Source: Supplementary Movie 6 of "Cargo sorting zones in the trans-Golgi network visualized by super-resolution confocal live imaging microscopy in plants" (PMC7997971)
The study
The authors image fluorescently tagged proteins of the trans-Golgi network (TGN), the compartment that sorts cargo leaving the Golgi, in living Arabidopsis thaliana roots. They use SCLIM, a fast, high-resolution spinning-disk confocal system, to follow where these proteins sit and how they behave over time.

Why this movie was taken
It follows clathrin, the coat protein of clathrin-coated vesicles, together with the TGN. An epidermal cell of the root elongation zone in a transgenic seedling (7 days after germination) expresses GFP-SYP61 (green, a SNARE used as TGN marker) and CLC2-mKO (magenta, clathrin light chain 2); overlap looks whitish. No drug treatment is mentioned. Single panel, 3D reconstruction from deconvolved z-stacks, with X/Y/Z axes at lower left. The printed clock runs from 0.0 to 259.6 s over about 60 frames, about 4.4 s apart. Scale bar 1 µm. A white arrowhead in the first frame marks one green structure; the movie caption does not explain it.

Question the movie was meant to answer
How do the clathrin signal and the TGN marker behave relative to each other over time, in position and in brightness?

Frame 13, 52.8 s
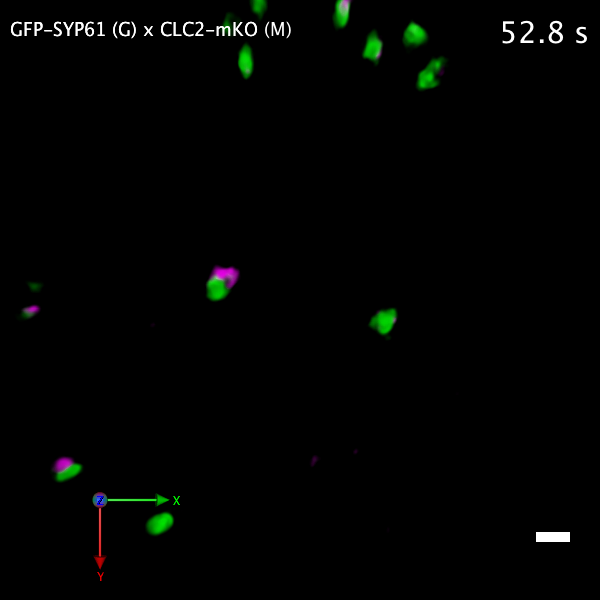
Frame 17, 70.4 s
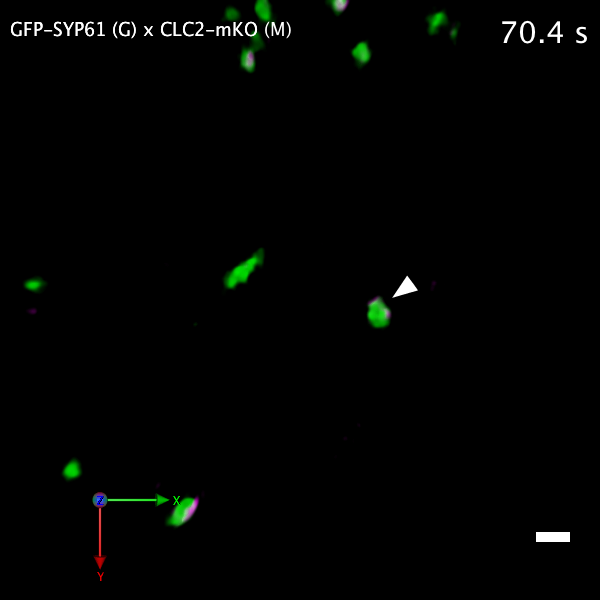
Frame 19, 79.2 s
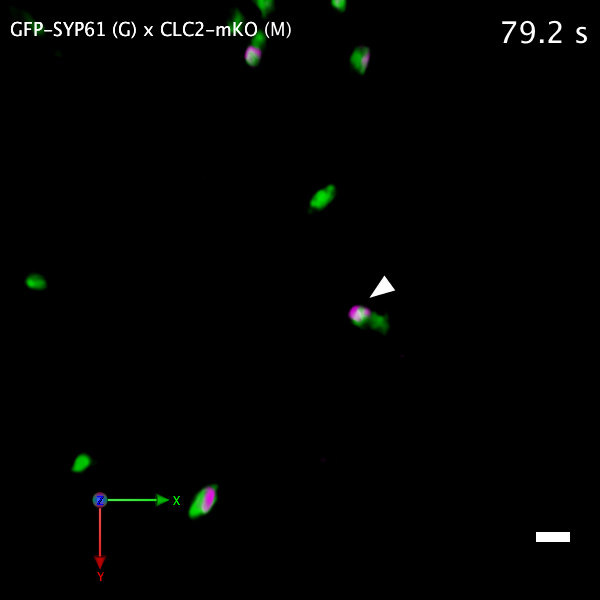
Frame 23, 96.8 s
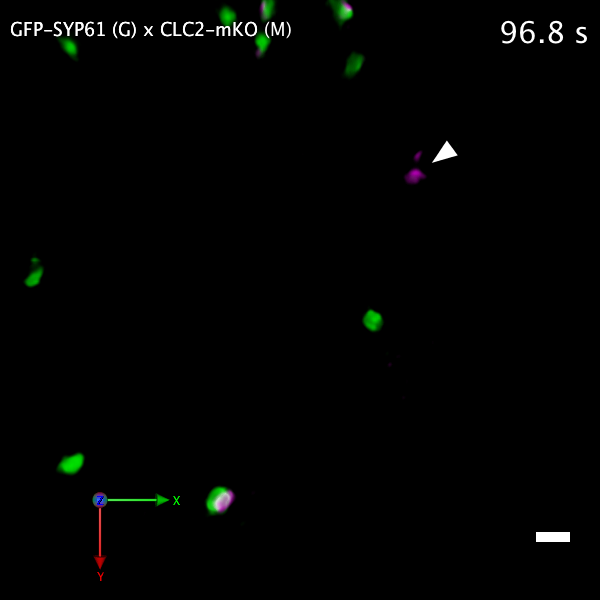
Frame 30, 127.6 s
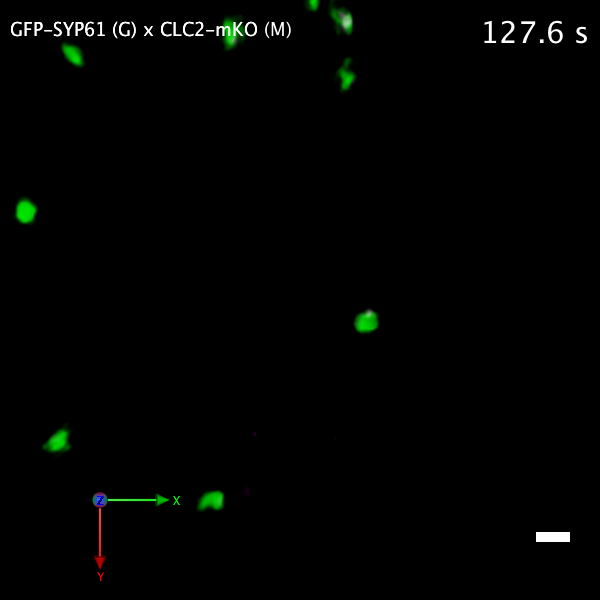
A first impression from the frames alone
SYP61 leaving the clathrin lobe is not visibly recovered by the partner lobe. Seen: at 79.2 s SYP61 is strong in the clathrin-bearing end and visibly dimmer in the other lobe. By 88.0 s the clathrin lobe has almost no SYP61, yet the partner has not brightened, and at 92.4 s the remnant is dim and holds about a third of the 79.2 s signal (earlier note). Established: a SNARE is a membrane protein and cannot dissolve into the cytosol. Inference: simple retrieval into the parent does not balance, so SYP61 may leave in carriers too small or dim to see, spread in depth, or have its GFP signal altered. The first round (0.0–22.0 s) shows a similar shortfall. This order, SNARE lost first and coat later, is a puzzle for how a carrier keeps or sheds its fusion machinery.

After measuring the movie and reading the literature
SYP61 leaves clathrin buds before the coat does
In five of five budding events picked from one movie of a plant root cell, the clathrin-covered piece lost the membrane marker SYP61 before its clathrin, and the part left behind did not clearly make up the loss while the piece was in view, but the rendered images cannot show where the marker went.

The key test could not be run: only raw 3D stacks can show whether SYP61 is conserved when a clathrin-rich piece leaves the trans-Golgi network (TGN). What follows describes rendered pixels.

The first reader saw a clathrin lobe lose the SNARE SYP61 without its partner brightening. The loss is there. Green in the lobe fell from 39.3k to 1.1k between 79.2 and 92.4 s, while clathrin held to 88 s. In five of five events picked by eye in this movie, the lobe lost about half or more of its SYP61 while clathrin was at 66-100% of its peak. Magenta covering green is unlikely to explain it, since green falls equally where magenta is weak.

The partner is less clear, and I corrected my own first reading. Its green rises 1.20 to 1.56 times by 92.4 s, depending on the dividing line. Undivided TGNs vary by 17% per frame, so this is not robust. By 101.2 s the rise is 1.6 to 1.9 times from the lowest frame, but only 1.22 times from the frame before it. Only one of five partners rose beyond noise while its lobe was in view, and that rise did not last. Total green fell to 44-60% in five of five and then partly rebounded. So the reader is right that the pixels do not balance. The background is clipped to zero, so dim carriers vanish and the deficit may not be missing protein. The claimed 'third' is ambiguous.

Best reading: the piece separates from the parent and its SYP61 and clathrin membranes split and fragment below display threshold. The order is seen; the destination and mechanism are untested. The GFP tag faces the cytosol (established topology), so pH quenching is unlikely.

The paper largely has this. Supplementary Fig. 4 shows this TGN, and its plot agrees with a weak, late recovery. Fig. 6c plots SYP61 falling before CLC2 in the released piece, with partial parent recovery, and the text describes splitting and fragmentation.

Evidence against generality: Movie 5 measured in my pixels gives the reverse order at 25.6 s, though the published order by 38.4 s. In Fig. 4h an AP-1 bud keeps its SYP61. Movie 2 has a SYP61-poor bud whose loss was not followed. I therefore claim the order only for these five events in one cell.

Yeast shows a related order, with the SNARE Tlg2 before clathrin, on a maturing cisterna. What remains new is the count and an untested deficit.

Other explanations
1. Retrieval of all SYP61 to the parent. For: parent recovery in Fig. 6c (about 0.70 to 0.88), late rise here. Against: partner gain beyond noise in only 1 of 5 while the lobe is in view; Supplementary Fig. 4c falls from about 0.43 to 0.35 between 83.6 and 92.4 s; parent SYP61 in Fig. 4e-f does not rise. 10%.

2. Rendering or threshold alone makes the deficit, with SYP61 nearly conserved. For: zero-clipped background, 17% frame noise, rebound of totals. Cannot be run without raw stacks. 15%.

3. A SYP61 piece moving out of the 2-3 um stack (depth). For: untestable here. Against: the clathrin part stays in view. 5%.

4. Magenta covering green. Against: in frames 19-20 green falls also where magenta is weak (mean 61 to 19) and the channels correlate positively in the lobe. Local occlusion is still possible, and Movie 5's reversed order at 25.6 s may reflect it. 3%.

5. GFP quenched by pH. Against: tag on the N-terminal, cytosolic side (established topology). Not tested here. 1%.

6. Bleaching. Against: totals rebound. 1%.

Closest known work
Nearest: PMC7997971 (source, opened). Same TGN (Supplementary Fig. 4) and same order in another event (Fig. 6c). Left as new: only the 5-of-5 count within this movie and the projected deficit, which is not a mass balance.

PMC6703704 (opened by passages): yeast TGN; the t-SNARE Tlg2 peaks before Sec7 and clathrin after it, then clathrin fragments. Similar order, but on a maturing cisterna rather than a detached piece.

PMC10361720 (opened by passages): yeast Tlg2p fades while Sec7 rises; no plant budding.

PMC9188535 (opened by passages): review of the Golgi-independent TGN; no SYP61 balance in the passages read.

PMC10616157 (not opened; abstract opening): plant clathrin-dependent TGN-to-Golgi recycling of a receptor.

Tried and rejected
My own first draft said the reader was wrong about the partner. An automatic split over five events does not support that: the early rise depends on where the line is drawn and on starting from the lowest frame. Withdrawn. The draft's 'repeat 1 of 1' for Movie 5 is also withdrawn.

Occlusion as the main cause: disfavoured (a check only shows that both channels can be bright together). Bleaching: disfavoured. Threshold: does not change direction. Search for faint SYP61 pieces: only two specks, sums 22 and 56, at 96.8 s; uninformative against a clipped background. Clathrin-pixel masks are biased, because parent pixels change class as clathrin leaves; replaced by the geometric split, whose automatic line is itself approximate in merged frames. Eight literature searches found no separate report.

